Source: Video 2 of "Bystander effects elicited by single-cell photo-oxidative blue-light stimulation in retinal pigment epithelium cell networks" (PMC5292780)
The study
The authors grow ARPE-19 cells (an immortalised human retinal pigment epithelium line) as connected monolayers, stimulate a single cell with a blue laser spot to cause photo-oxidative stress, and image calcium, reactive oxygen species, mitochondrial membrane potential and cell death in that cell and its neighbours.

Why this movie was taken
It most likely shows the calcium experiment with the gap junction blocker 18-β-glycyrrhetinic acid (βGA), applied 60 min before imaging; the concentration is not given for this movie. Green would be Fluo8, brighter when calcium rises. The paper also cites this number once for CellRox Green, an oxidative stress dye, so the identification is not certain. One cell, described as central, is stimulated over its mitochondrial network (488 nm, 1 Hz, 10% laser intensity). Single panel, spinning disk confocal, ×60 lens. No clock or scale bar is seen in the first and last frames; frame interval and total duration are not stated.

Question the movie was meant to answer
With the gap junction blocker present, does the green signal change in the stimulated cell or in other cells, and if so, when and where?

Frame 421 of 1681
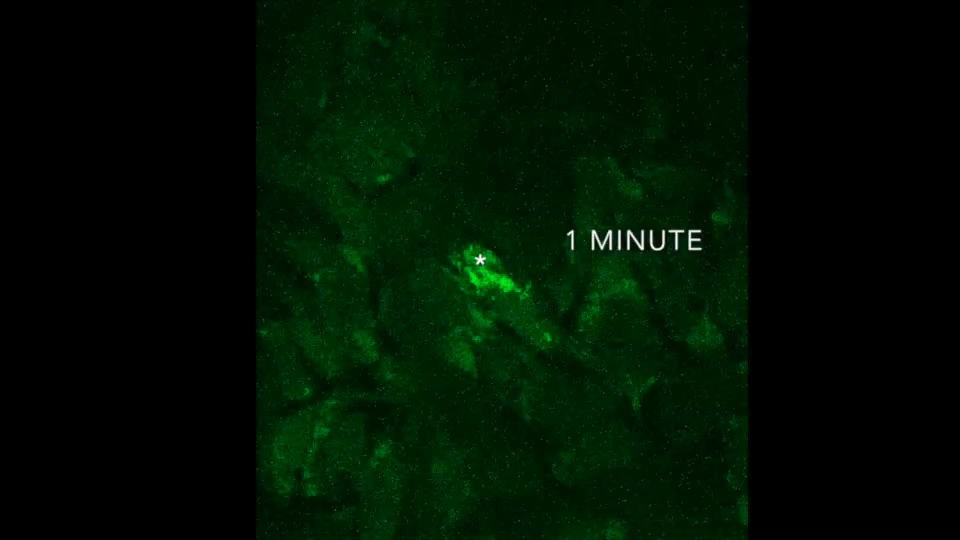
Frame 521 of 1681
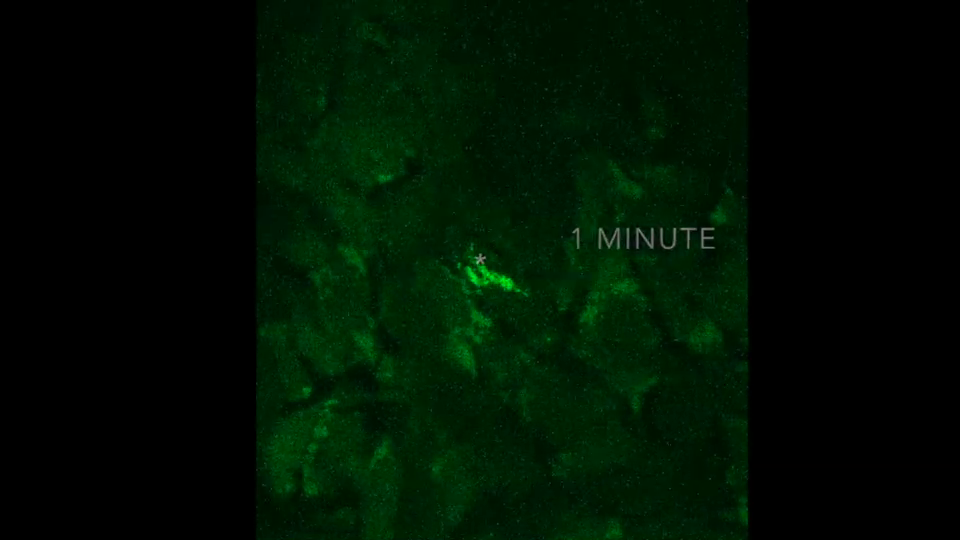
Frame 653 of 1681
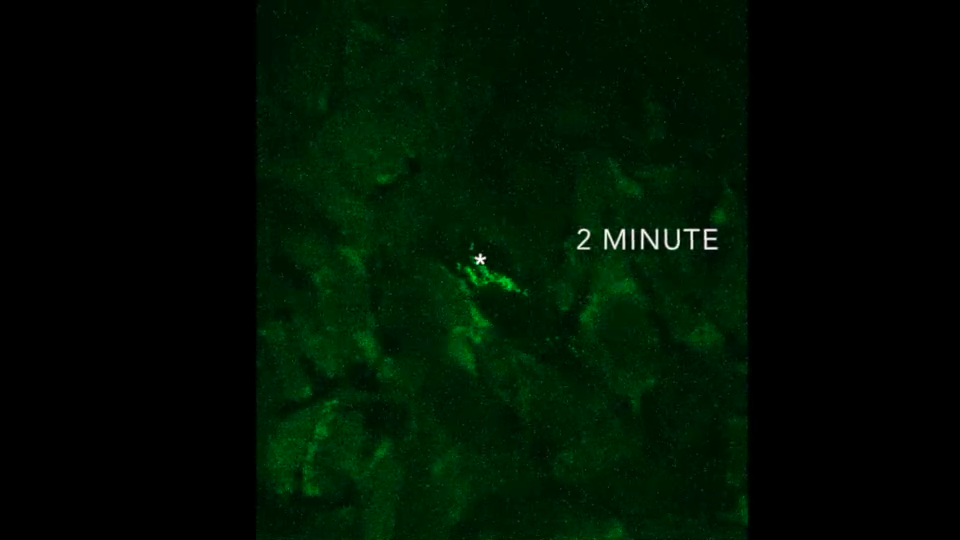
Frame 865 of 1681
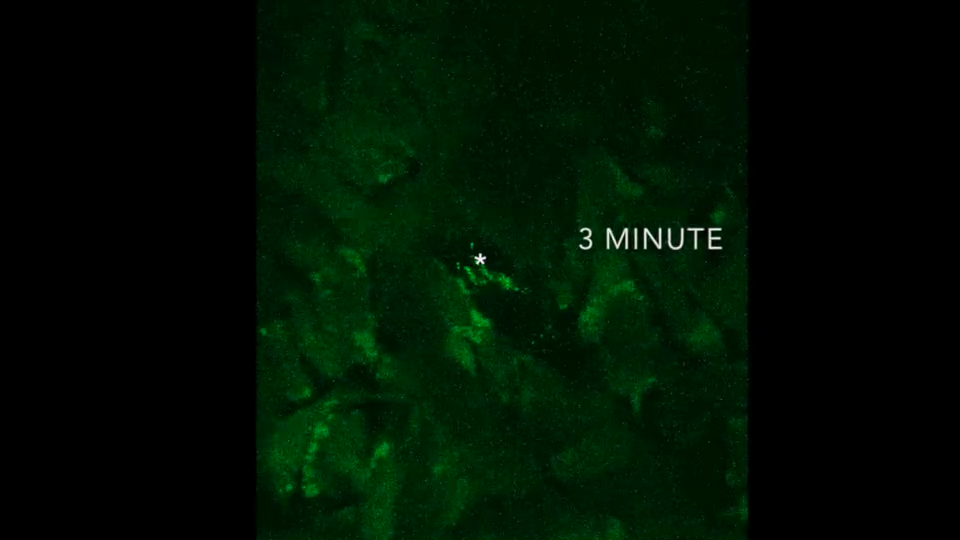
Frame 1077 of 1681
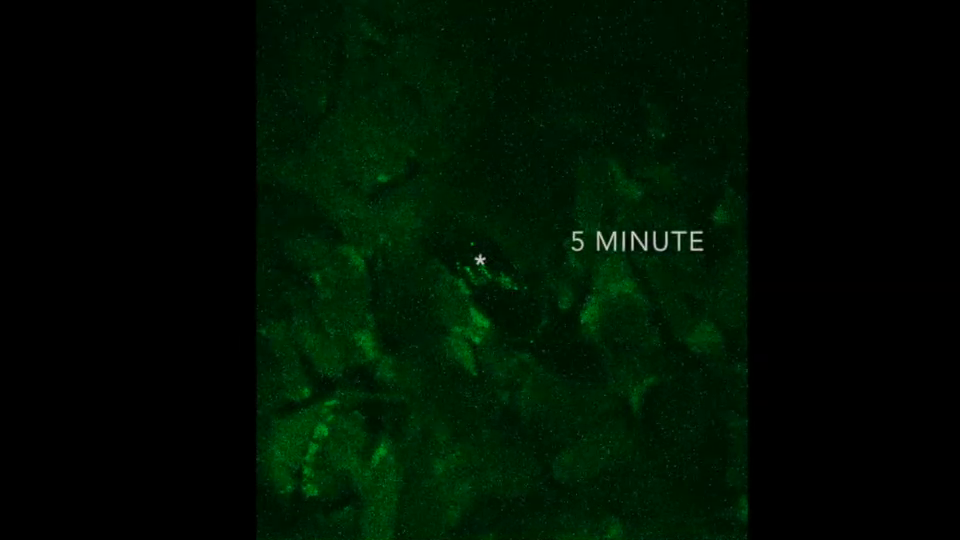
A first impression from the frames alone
Dye-holding organelles outlive the cytosol and change from strands to beads to dots. After the soluble signal goes, a sharp-edged band with finger-like strands pointing toward the laser mark stays bright (frames 481-673). It then thins and breaks into granules (about 817-961) and is only a trace by about 1501, halving roughly every 330 frames. The sequence resembles a mitochondrial network fragmenting while its inner compartment still retains dye. It is surprising that the organelles nearest the irradiation keep signal longest; if they are the primary oxidant source, their membranes should fail first. Thinning by bleaching of dim strands could imitate fragmentation.

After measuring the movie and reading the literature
Injured cell's organelles keep dye, break into dots
After a blue laser spot injures one retinal pigment cell, the green calcium dye leaves the cell fluid and nucleus but stays for minutes in a small network, probably mitochondria, whose pattern breaks from strands into dots as it dims.

What cannot be decided comes first. This movie has one stimulated cell and no mitochondrial marker, so the organelle is inferred. No matrix protein, pore blocker or calcein-cobalt test exists here, and I did not run a null with each pixel fading at its own rate.

The observation itself holds. Green rises through the cell, nucleus included, then the soluble signal drains: nucleus 147 at frame 270, 21 by frame 800. A sharp band with strands towards the mark stays at 176 and fades with a half-life near 300 frames, about 1.7 labelled minutes. Its pattern changes beyond uniform fading: correlation with frame 505 is 0.66 against 0.99 by frame 1010, and two objects become eight by frame 865. A lower threshold shows much less change, and uneven fading could explain part. One dot brightens while its surroundings dim; movement, contraction or a focus shift could each do that.

The sister movies help with identity. In s4, Fluo8 fills TMRM-labelled strands while TMRM is high; dots form as TMRM falls, and green stays. In s5, which matches the 100 uM blocker row of Fig. 4a, Fluo8 is still full when TMRM has reached its floor, then fades as dots over minutes. That is 2 of 2 two-dye movies, one cell each. Soluble signal lost before organelle signal is seen in 3 of 3 other Fluo8 movies, but only s5 fades like this one; in s2 the dots brighten.

I narrow one claim. In s5 mitochondria near the mark lose TMRM at once and never load Fluo8, but that is 1 of 4 movies, and bleaching is possible. In s2 and s4 dots persist at the drawn mark, and in the main movie the nearest band pixels fade no faster. Fig. 4a even draws the s4 mark elsewhere. Why the band near the light survives stays open.

The paper states mitochondrial uptake and later depolarisation, shows this cell in Fig. 3a, and pictures green-only dots in Fig. 4a; in what I read it does not discuss the shape change or retained dye. Figs 5-7 and the plotted supplement were not viewed. PMC4316155 already reports punctate calcium dye and mitochondrial fragmentation after a laser spot, though not as mitochondrial uptake. PMC9647522 separates depolarisation from large-pore opening.

What remains is modest: dye retained after TMRM loss, in two cells. Photofixed or precipitate-bound dye would look the same. A new case of a known kind.

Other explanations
1. Uneven dye loss imitating break-up (0.35 as main cause here). For: pixel half-lives span 198-736 frames (10th-90th percentile), enough on their own to lower the shape correlation; matching null not run. Against: one dot brightens in absolute terms; s4 goes to dots without green fading.
2. ER, lysosomes or mixed membranes (0.2). For: PMC4316155 says punctate calcium indicator after laser injury was not selective mitochondrial uptake; within-band baseline correlation is only 0.47. Against: TMRM overlap in s4 and s5, 2 of 2.
3. TMRM unquenching or crosstalk (0.05). Against: no visible TMRM in the main movie; s4 green rises before TMRM falls.
4. Dye fixed by photo-oxidation or bound to calcium precipitate (0.35 as contributor). Not testable here.
5. Focus shift (0.1 as main cause). Lateral drift excluded only in one area; axial movement of a shrinking cell is not excluded and could explain the single brightening dot.
6. Movie is CellROX Green (0.02). Against: Fig. 3a lower row is this same field, labelled 100 uM bGA Fluo8; CellROX marks nuclei.

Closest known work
Nearest opened: PMC4316155 (passages). Femtosecond laser on a cytosolic spot; calcium indicator turns punctate in minutes, mitochondria fragment from the spot outward, potential is lost, cyclosporin A tested. Differs: pulsed laser; says the puncta are not selective mitochondrial uptake; mitochondrial indicators leak out.
PMC5292780 (source, opened): same cells; uptake and green-only dots pictured, shape change not described.
PMC9647522 (passages): calcium-induced depolarisation precedes the high-conductance pore, in HAP1 cells. Differs: ferutinin/calcium and refractive index, not retained Fluo8 or light.
Abstract openings only: PMC6994599 (swelling without depolarisation, drug), PMC9146742 (photon-stress pore model), PMC9651161 (RPE mitochondrial imaging).
Left as new: only that calcium dye stays in RPE mitochondria after TMRM loss as they go to dots, pictured but not discussed in the source.

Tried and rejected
Withdrawn: my earlier statement that organelles nearest the beam fail first and so explain the reader's puzzle. It rests on s5 alone, where bleaching is possible; s2, s4 and the main movie do not agree at the drawn mark.
Rejected as main cause: clipping, lateral drift in the area tested, field bleaching, a bleaching gradient centred on the mark, uniform fading plus noise.
Weak or contrary: s4, where rounding is plain by eye, gave a poor shape readout: green aspect ratio 2.98 at frame 1 (dim), 2.49 at 121, 1.57 at 351, back to 1.98 at 386; object count 55, 28, then 48-51, no net rise. So these metrics do not validate fragmentation independently. s2 dots brighten from 74 to 147 rather than fade, and strands there were not measured. s4 labels read 1, 3, then 1 MINUTE, so no rates are given. A first s5 run failed for memory, redone.

